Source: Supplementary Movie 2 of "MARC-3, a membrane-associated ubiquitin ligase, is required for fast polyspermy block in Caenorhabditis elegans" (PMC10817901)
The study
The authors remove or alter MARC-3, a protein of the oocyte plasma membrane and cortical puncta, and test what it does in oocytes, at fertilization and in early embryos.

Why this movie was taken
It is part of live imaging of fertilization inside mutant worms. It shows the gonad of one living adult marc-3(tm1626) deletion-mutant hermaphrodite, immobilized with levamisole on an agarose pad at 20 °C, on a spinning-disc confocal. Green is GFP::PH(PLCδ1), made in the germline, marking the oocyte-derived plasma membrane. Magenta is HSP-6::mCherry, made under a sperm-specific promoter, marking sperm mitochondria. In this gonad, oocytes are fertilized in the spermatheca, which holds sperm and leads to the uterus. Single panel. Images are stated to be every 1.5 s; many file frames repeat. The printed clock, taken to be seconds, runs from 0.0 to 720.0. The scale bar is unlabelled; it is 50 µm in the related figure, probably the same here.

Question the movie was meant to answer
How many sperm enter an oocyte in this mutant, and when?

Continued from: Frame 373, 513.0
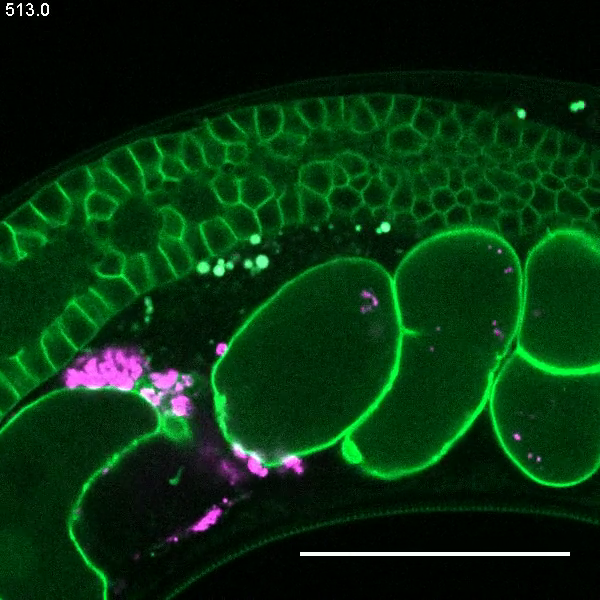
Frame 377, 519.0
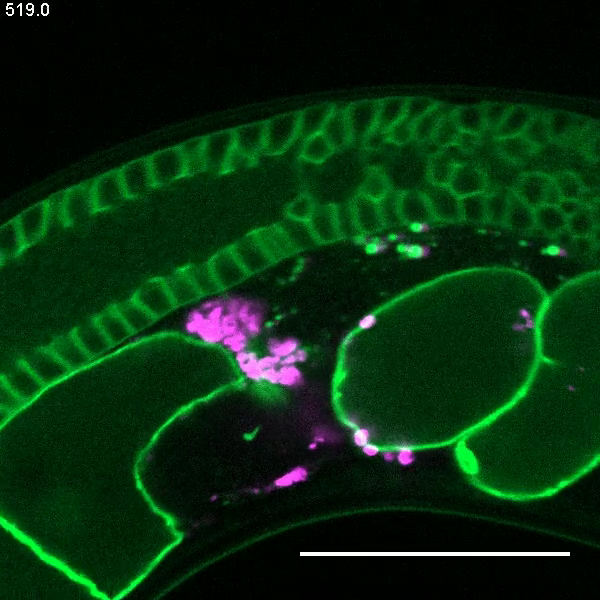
The gonad slides about 20–28 µm along the body's curve toward the uterine side, fastest at 514.5–516 s and then slowing, so residual body movement again dominates. The egg rotates roughly 18° and keeps its contact with the older egg, while its separation from the main sperm mass grows by about 5 µm. That gap could be stretching of the tract or slight further exit, so expulsion cannot be isolated here.

The upper-shoulder sperm, the lower-flank sperm and the internal HSP-6::mCherry group move and rotate as one unit, so the sperm combing seen before has paused. The shoulder sperm seems to cross the membrane at 514.5 s but is back at the GFP::PH rim by 516 s, a channel-offset effect rather than entry. The upper internal group survives as a few grains; the lower one remains unresolved, so the sperm count is unchanged.

The next oocyte's bleb blurs, probably leaving focus, and this oocyte's boundary with the following oocyte comes into view.

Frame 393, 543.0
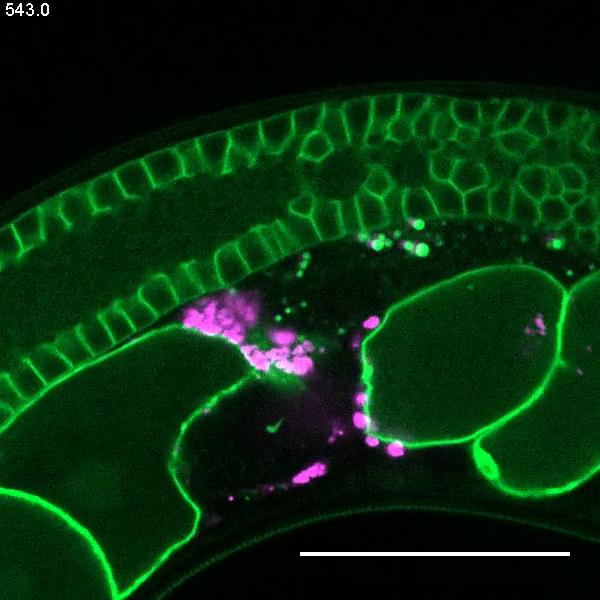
The fertilized egg's trailing end is being flattened, probably against the closing spermathecal exit. Its rounded rear gains a kink at the upper shoulder by 523.5 s and becomes an almost straight face by about 531 s, then holds. The GFP::PH along this face is thick and bumpy, suggesting slack membrane gathering as the end shortens; cortical contraction could contribute.

Sperm line both corners, and another sharpens along the lower rear by 543 s. They stay compact and outside the boundary. The shoulder sperm lifts away at 526.5 and 543 s but touches the rim in between, consistent with channel offset during motion rather than detachment.

Near the leading end, the upper HSP-6::mCherry grains persist, with faint haze below that may be the defocused lower group. Two-sperm entry remains favoured, without new proof.

Behind, the next oocyte's recessed face pushes out about 3 µm relative to its lower corner, while the following oocyte bulges into its rear from about 535 s. Sheath contraction may be pressing the queue forward.

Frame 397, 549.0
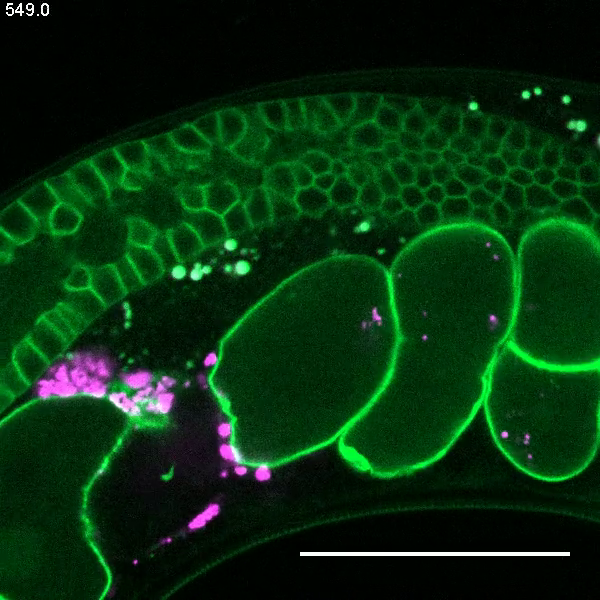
The gonad slides back toward the oocyte side, carrying the egg about 29 µm, fastest up to 546 s and then braking. The distal germline moves farther and the oocyte less, and the egg tilts roughly 15° along the body's curve, so residual body movement dominates. The gap between egg and sperm mass shrinks by about 2–3 µm, so much of its widening at 519 s was probably tract stretch rather than further exit.

Sperm along the flattened rear appear to detach during the fast phase but return to the GFP::PH rim as motion slows, confirming channel offset. Inside, the upper HSP-6::mCherry grains stay about 4 µm from the leading edge; the lower group is still unresolved, leaving the two-sperm reading unchanged.

The older egg's HSP-6::mCherry is now scattered as specks, so counts are safer soon after entry. Beyond it, two compartments share a bright boundary and together match one egg's size: probably a two-cell embryo, with most of the sperm-derived spots in one cell, though adjoining eggs remain possible.

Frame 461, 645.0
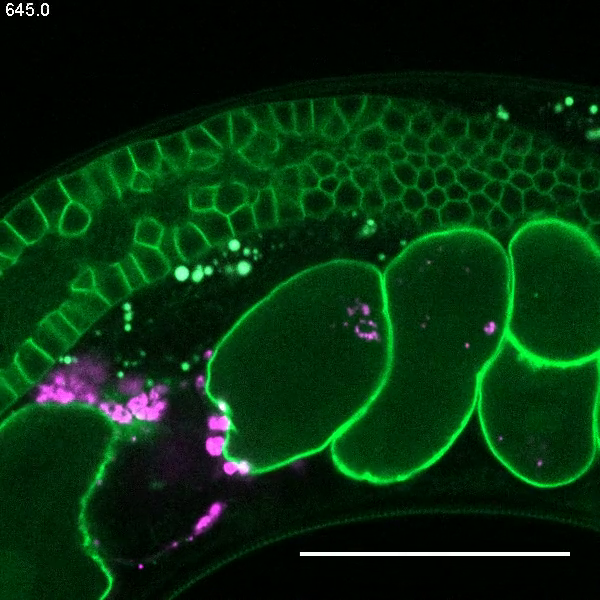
The egg again shows two internal groups of sperm mitochondria, near its leading end where the two entry candidates first appeared. The HSP-6::mCherry grains spread into an elongated array by 580.5 s. By 645 s they form an upper cluster and a lower ring with a hollow centre, about 4 µm apart. If the ring is the lost lower group back in focus, two-sperm entry remains favoured. The spacing is smaller than the earlier 7 µm, though, so the upper group may instead be spreading. Both stay about 4–5 µm from the leading edge, as expected if sperm chromatin waits near the cortex during meiosis.

The gonad is nearly still, so overlap is more trustworthy. The egg's flattened rear folds into a step about 3 µm deep, and sperm lodge there but remain compact and outside.

The older egg's GFP::PH-rich body thins and nearly disappears by 645 s, probably a membrane fold flattening or leaving the plane; this is not evidence of a polar body.

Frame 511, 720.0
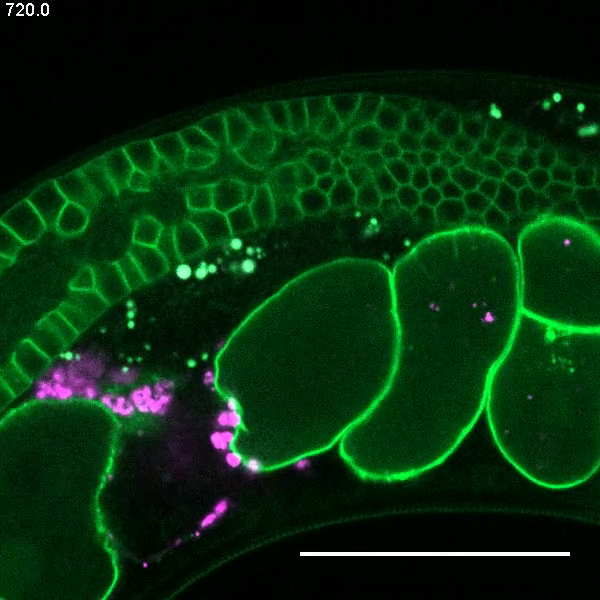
The egg's sperm mitochondria probably leave the imaged plane rather than being destroyed. At 657 s the two HSP-6::mCherry groups still lie side by side and almost merge; they thin to a few grains by 682.5 s and haze by 694.5 s, and are gone by 720 s. The older egg's compact mitochondrial spot similarly dims, then returns by 694.5 s, so mitochondria can drift through focus. In other C. elegans embryos, paternal mitochondria are cleared later by autophagy. Sperm lodged in the rear step stay compact and outside.

In the probable two-cell embryo, GFP::PH thickens at the shared boundary by 670.5 s, and puncta appear several micrometres inside the lower cell. Membrane internalization is plausible, though a midbody remnant or refocused structures could contribute. Faint GFP::PH streaks under the older egg's upper surface may be cortical infoldings.

Two-sperm entry remains the best reading for this marc-3 egg. Entry falls between contact, at about 106–108 s, and closure of the GFP::PH rim outside both bodies, by about 138 s; none of the sperm that touched the egg afterward was seen to enter in this plane.

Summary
This hermaphrodite's gonad moves oocytes in single file through a sperm-filled spermatheca into the uterus. The proximal oocyte rounds up and peels from its neighbour at about 31–48 s. It then squeezes toward the sperm, meets them at 105–108 s, and frees its trailing end by about 144 s. Sheath contraction and the distal valve probably drive this, though neither is labelled. The two sperm marked at 108 s then pass inside: GFP::PH reappears outside them from about 120 s and is continuous beyond the upper by 127.5 s and the lower by about 138 s. The lower group of HSP-6::mCherry grains stays in view inside the front; the upper leaves focus and a matching group returns by about 322 s. Both become loose rings by 379.5 s, about 7 µm apart. Many other sperm press into membrane dents but remain compact and outside. Between 393 and 486 s the egg leaves most of the sperm and presses against an older egg, probably entering the uterus. Its rear flattens by 531 s. The internal groups fade from about 657 s and are gone by 720 s, probably out of plane. Several abrupt displacements are residual body movement rather than transport.

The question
The movie largely answers for this egg. Two sperm probably entered, within about 30 s of first contact (105–108 s) and nearly together, because two HSP-6::mCherry bodies at separate front sites lie inside a resealed GFP::PH boundary by about 127–138 s. Two similar groups, marked by the authors at 379.5 and 483 s, then survive the exit squeeze. Two separate entry sites make one sperm's mitochondria splitting unlikely, though DNA is unlabelled and the upper group was out of focus from about 138 to 300 s. The exact moment and order of fusion are not resolved, since tilted membrane may exaggerate the gap at the front, and further sperm could lie outside this single plane. No later entry is seen. One egg, without a control here, cannot give a frequency or show that MARC-3 loss caused it.

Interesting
1. The next oocyte extends a GFP::PH-rich bleb that becomes stalked by 268.5 s and later shrinks while still attached; a hollow body nearby may be an earlier shed fragment. Bleb formation is clear, shedding uncertain. Levamisole or mutant cortical weakness could contribute. Compare wild type and other immobilization methods, with a cortical actomyosin marker and z-stacks.

2. Two sperm enter within about 30 s, yet many others stay lodged in dents for minutes without dispersing, even in the rear step at 720 s. The egg may lack only an early block and still have a later one, or these sperm may lack fusion competence. By contrast, egg-3 knockdown gives late calcium waves in the uterus, read as later polyspermy (PMC10655868). Early double entry and persistent contact are well supported, the later block is a guess. Label sperm membrane and DNA, add a calcium reporter, and image quickly in 3D.

3. GFP::PH puncta appear inside one cell of the probable two-cell embryo by about 670–720 s, beside the thickened boundary. They could be internalized membrane or a midbody remnant, or structures refocusing; confidence is low. Add endosome and midbody markers and image volumes.

